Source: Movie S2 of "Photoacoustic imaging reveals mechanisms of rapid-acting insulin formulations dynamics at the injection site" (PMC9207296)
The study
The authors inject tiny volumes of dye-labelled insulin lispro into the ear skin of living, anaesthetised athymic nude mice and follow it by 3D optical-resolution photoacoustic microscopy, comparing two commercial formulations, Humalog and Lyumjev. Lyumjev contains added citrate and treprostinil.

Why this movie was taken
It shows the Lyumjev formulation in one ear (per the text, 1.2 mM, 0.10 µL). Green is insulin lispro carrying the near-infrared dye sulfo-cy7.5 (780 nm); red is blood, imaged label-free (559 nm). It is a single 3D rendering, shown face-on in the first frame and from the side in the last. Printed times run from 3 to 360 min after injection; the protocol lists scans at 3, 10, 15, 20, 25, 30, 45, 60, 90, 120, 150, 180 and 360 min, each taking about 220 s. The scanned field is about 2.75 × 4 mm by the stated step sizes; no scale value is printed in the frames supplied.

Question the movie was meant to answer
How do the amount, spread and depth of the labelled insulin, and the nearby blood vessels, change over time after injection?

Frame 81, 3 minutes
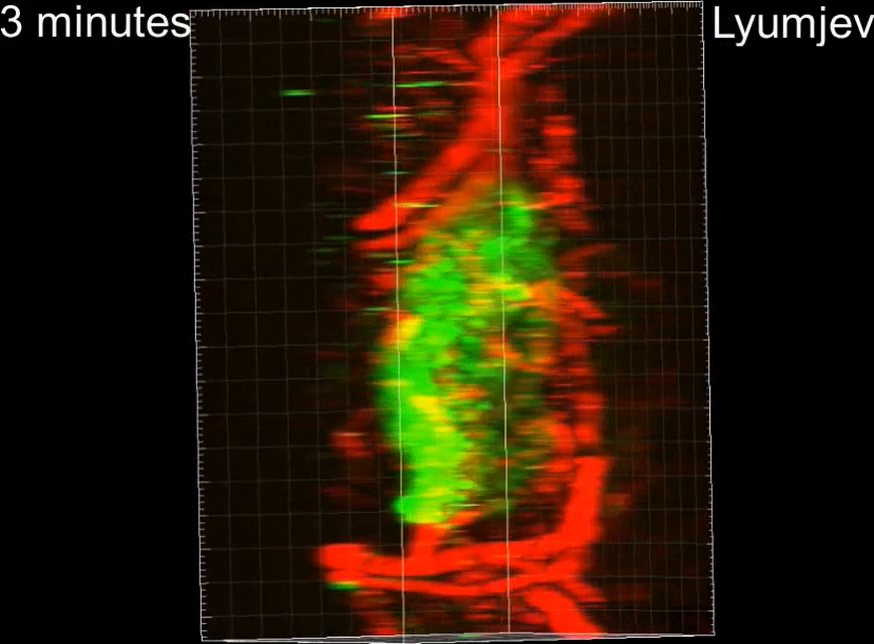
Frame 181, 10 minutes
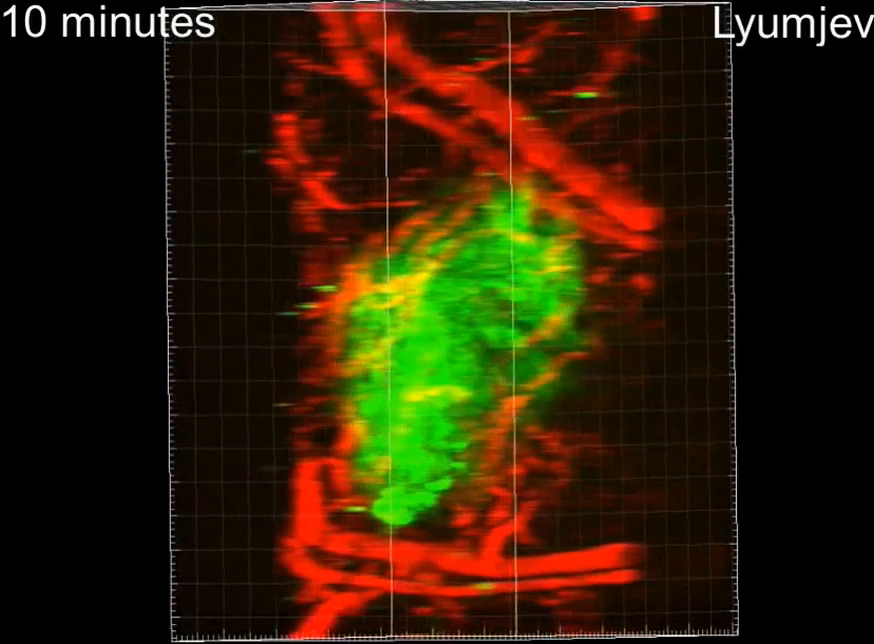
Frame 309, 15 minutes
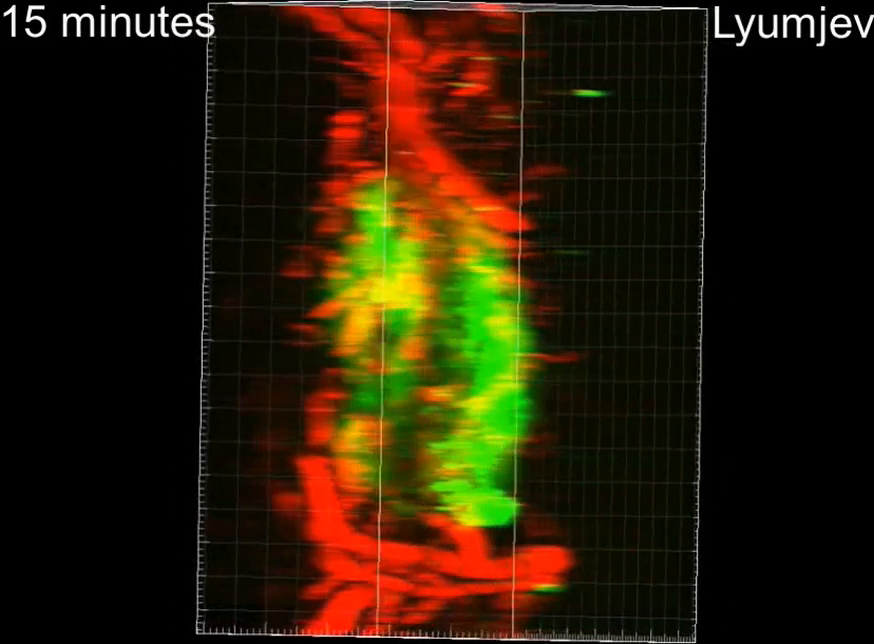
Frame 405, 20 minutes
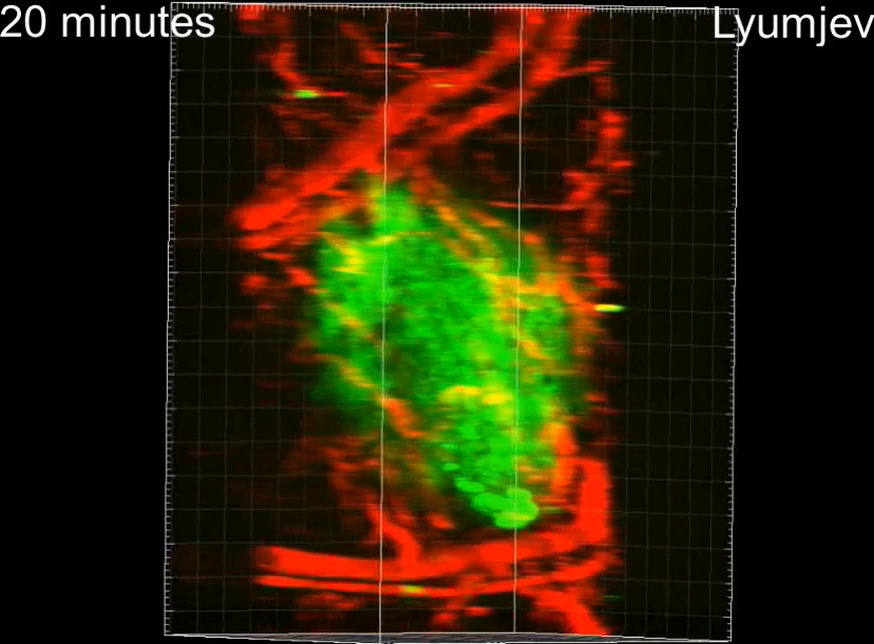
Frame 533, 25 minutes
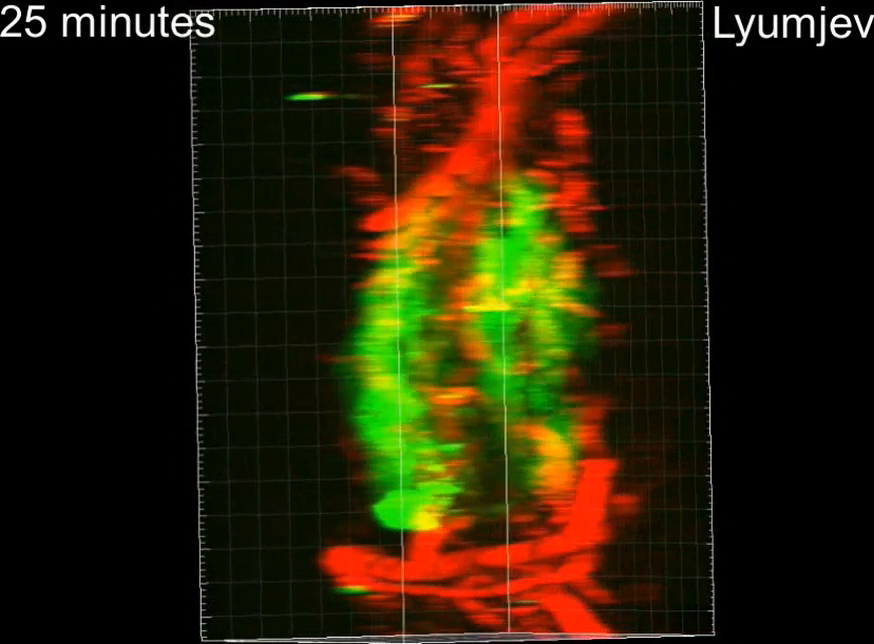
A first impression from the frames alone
The injected tissue thickens slowly over about 1.5 hours, plateaus, then largely recovers by 6 hours. Seen: the two dye sheets move apart from 10 to 90-120 minutes, hold to 180, and lie much closer at 360 (earlier notes: about three-quarters above the start at peak, about a quarter at the end). The injected volume was already in place at 3 minutes, so later growth needs another fluid source or a change in ear shape. Known: citrate is reported to raise vascular permeability and treprostinil to dilate vessels (PMC7698997). Inference: excipient-driven plasma leak could add fluid, diluting the depot while also aiding uptake. The companion Humalog movie separates less. This is one ear, and late separation rests mainly on the lobe because its sheet has faded.

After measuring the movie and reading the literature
Faster insulin formulation temporarily swells the injected ear
In the one ear filmed, the site injected with the faster insulin formulation slowly puffed up for about an hour and was mostly flat again at six hours; the source paper already reports this swelling and measures it up to 45 minutes.

Three tests this claim needs could not be run: excipient-only injections, a leak tracer, and a second Lyumjev ear. The movie is one ear against one Humalog ear. The effect itself is already in the source paper.

What is seen. In the single Lyumjev ear the two dye sheets lie 115 px apart at 10 min, 137 at 20, 163 at 30, 192 at 60 and 185 at 120. The gain to 60 min is about 1.7x by peaks and 1.46x by outer edges. Vessels outside the bolus keep nearly the same offset from the deep sheet, so this is not drift.

What went against the claim. The plateau to 180 min rests on the bright lobe, which reads 203 px at 120 and 199 at 180. The other markers fall: blood edge 154 to 123 px, shallow speck 163 to 148 px, and a very faint sheet 180 to 143 px. The lobe is a poor ruler: in Humalog it rises 58 to 83 px from 3 to 90 min while the sheets barely part, and it stands proud on a flattened ear at 360 min. I also first treated blood as an independent check. Humalog blood climbs too, 36.5 to 64 px, so fading dye partly uncovers it. The check is therefore weaker than I claimed during the rise.

Humalog's edge-on frames are labelled 3, 15, 25, 45, 90 and 150 min, which corrects my first version. Its sheets rise at most about 18% and return, far less than Lyumjev, though not zero.

At 360 min the raised upper sheet is gone in the Lyumjev ear, and blood is back near its 10 min height. The mouse had been awake and was remounted, with no scan in between, so the timing of recovery is unknown.

Cause is untested. A formulation difference is well supported by the paper's n = 3 per group to 45 min. Plasma leak is one inference among others, including matrix loosening and osmotic uptake.

The paper names tissue expansion in its abstract, measures it (about 1.5x against about 1.0x at 45 min), and attributes it to citrate and treprostinil. Fig 2C pictures the ear out to 360 min. What remains is a set of numbers after 45 min from one ear. Extending Fig 2D to 360 min in the existing replicates, with the skin surface rather than the lobe, would settle it.

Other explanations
1. Dye fading or display. Peak positions do not depend on brightness through 60 min, but fading corrupts the 180 min sheet and uncovers blood in both ears. About 5% for the early rise; larger for late values.
2. Whole-ear drift or tilt. The deep sheet drifts from 104 to 61 px, but vessels outside drift with it. About 5% to 180 min; remounting could affect 360 min.
3. Lobe as a false thickness marker. The Humalog lobe rises 58 to 83 px from 3 to 90 min while its sheets stay 60-75 px, and it stands above a flattened ear at 360 min. About 75% that it inflates the late Lyumjev values.
4. Matrix loosening, redistribution of injected fluid, or osmotic water uptake instead of plasma leak. Not tested; about 35%.
5. Depth or trauma differences between ears. Fig 2D replicates argue against; about 7%.
6. Reduced drainage under anaesthesia, relieved on waking. Humalog had the same anaesthesia without equal swelling, so insufficient alone; it may set recovery, about 15%.

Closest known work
Nearest: PMC9207296 (source, opened): same effect, formulations, apparently the same ears, and mechanism, with n = 3 to 45 min. Left as new: only numbers after 45 min, from one ear. PMC7698997 (opened): states the excipient roles; clinical glucose study, no swelling measured. PMC9534965 (opened): same microscopy of mouse ear with dye-labelled antibody; passages returned concern lymphatics and other structures, not thickening. PMC10704085 (opened): antibody injection site; no match for expansion, swelling, oedema or thickness. PMC10382358 (opened): MRI of tissue expansion by injected saline; measured against injected volume.

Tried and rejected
Oblique frames: box walls were picked as sheets, so only edge-on frames were used and walls masked. The first 360 min separation (265 px) was a wall or background peak and was discarded. Humalog 360 min automatic sheet values (115-133 px) come from oblique frames with peaks of 41-45 grey levels, and were also discarded. Blood height as a fully independent check was withdrawn after Humalog showed a similar climb. My first Humalog time labels were wrong and are corrected from a check. The lobe was rejected as a late height marker. Recovery rate was not fitted: there is one late scan.

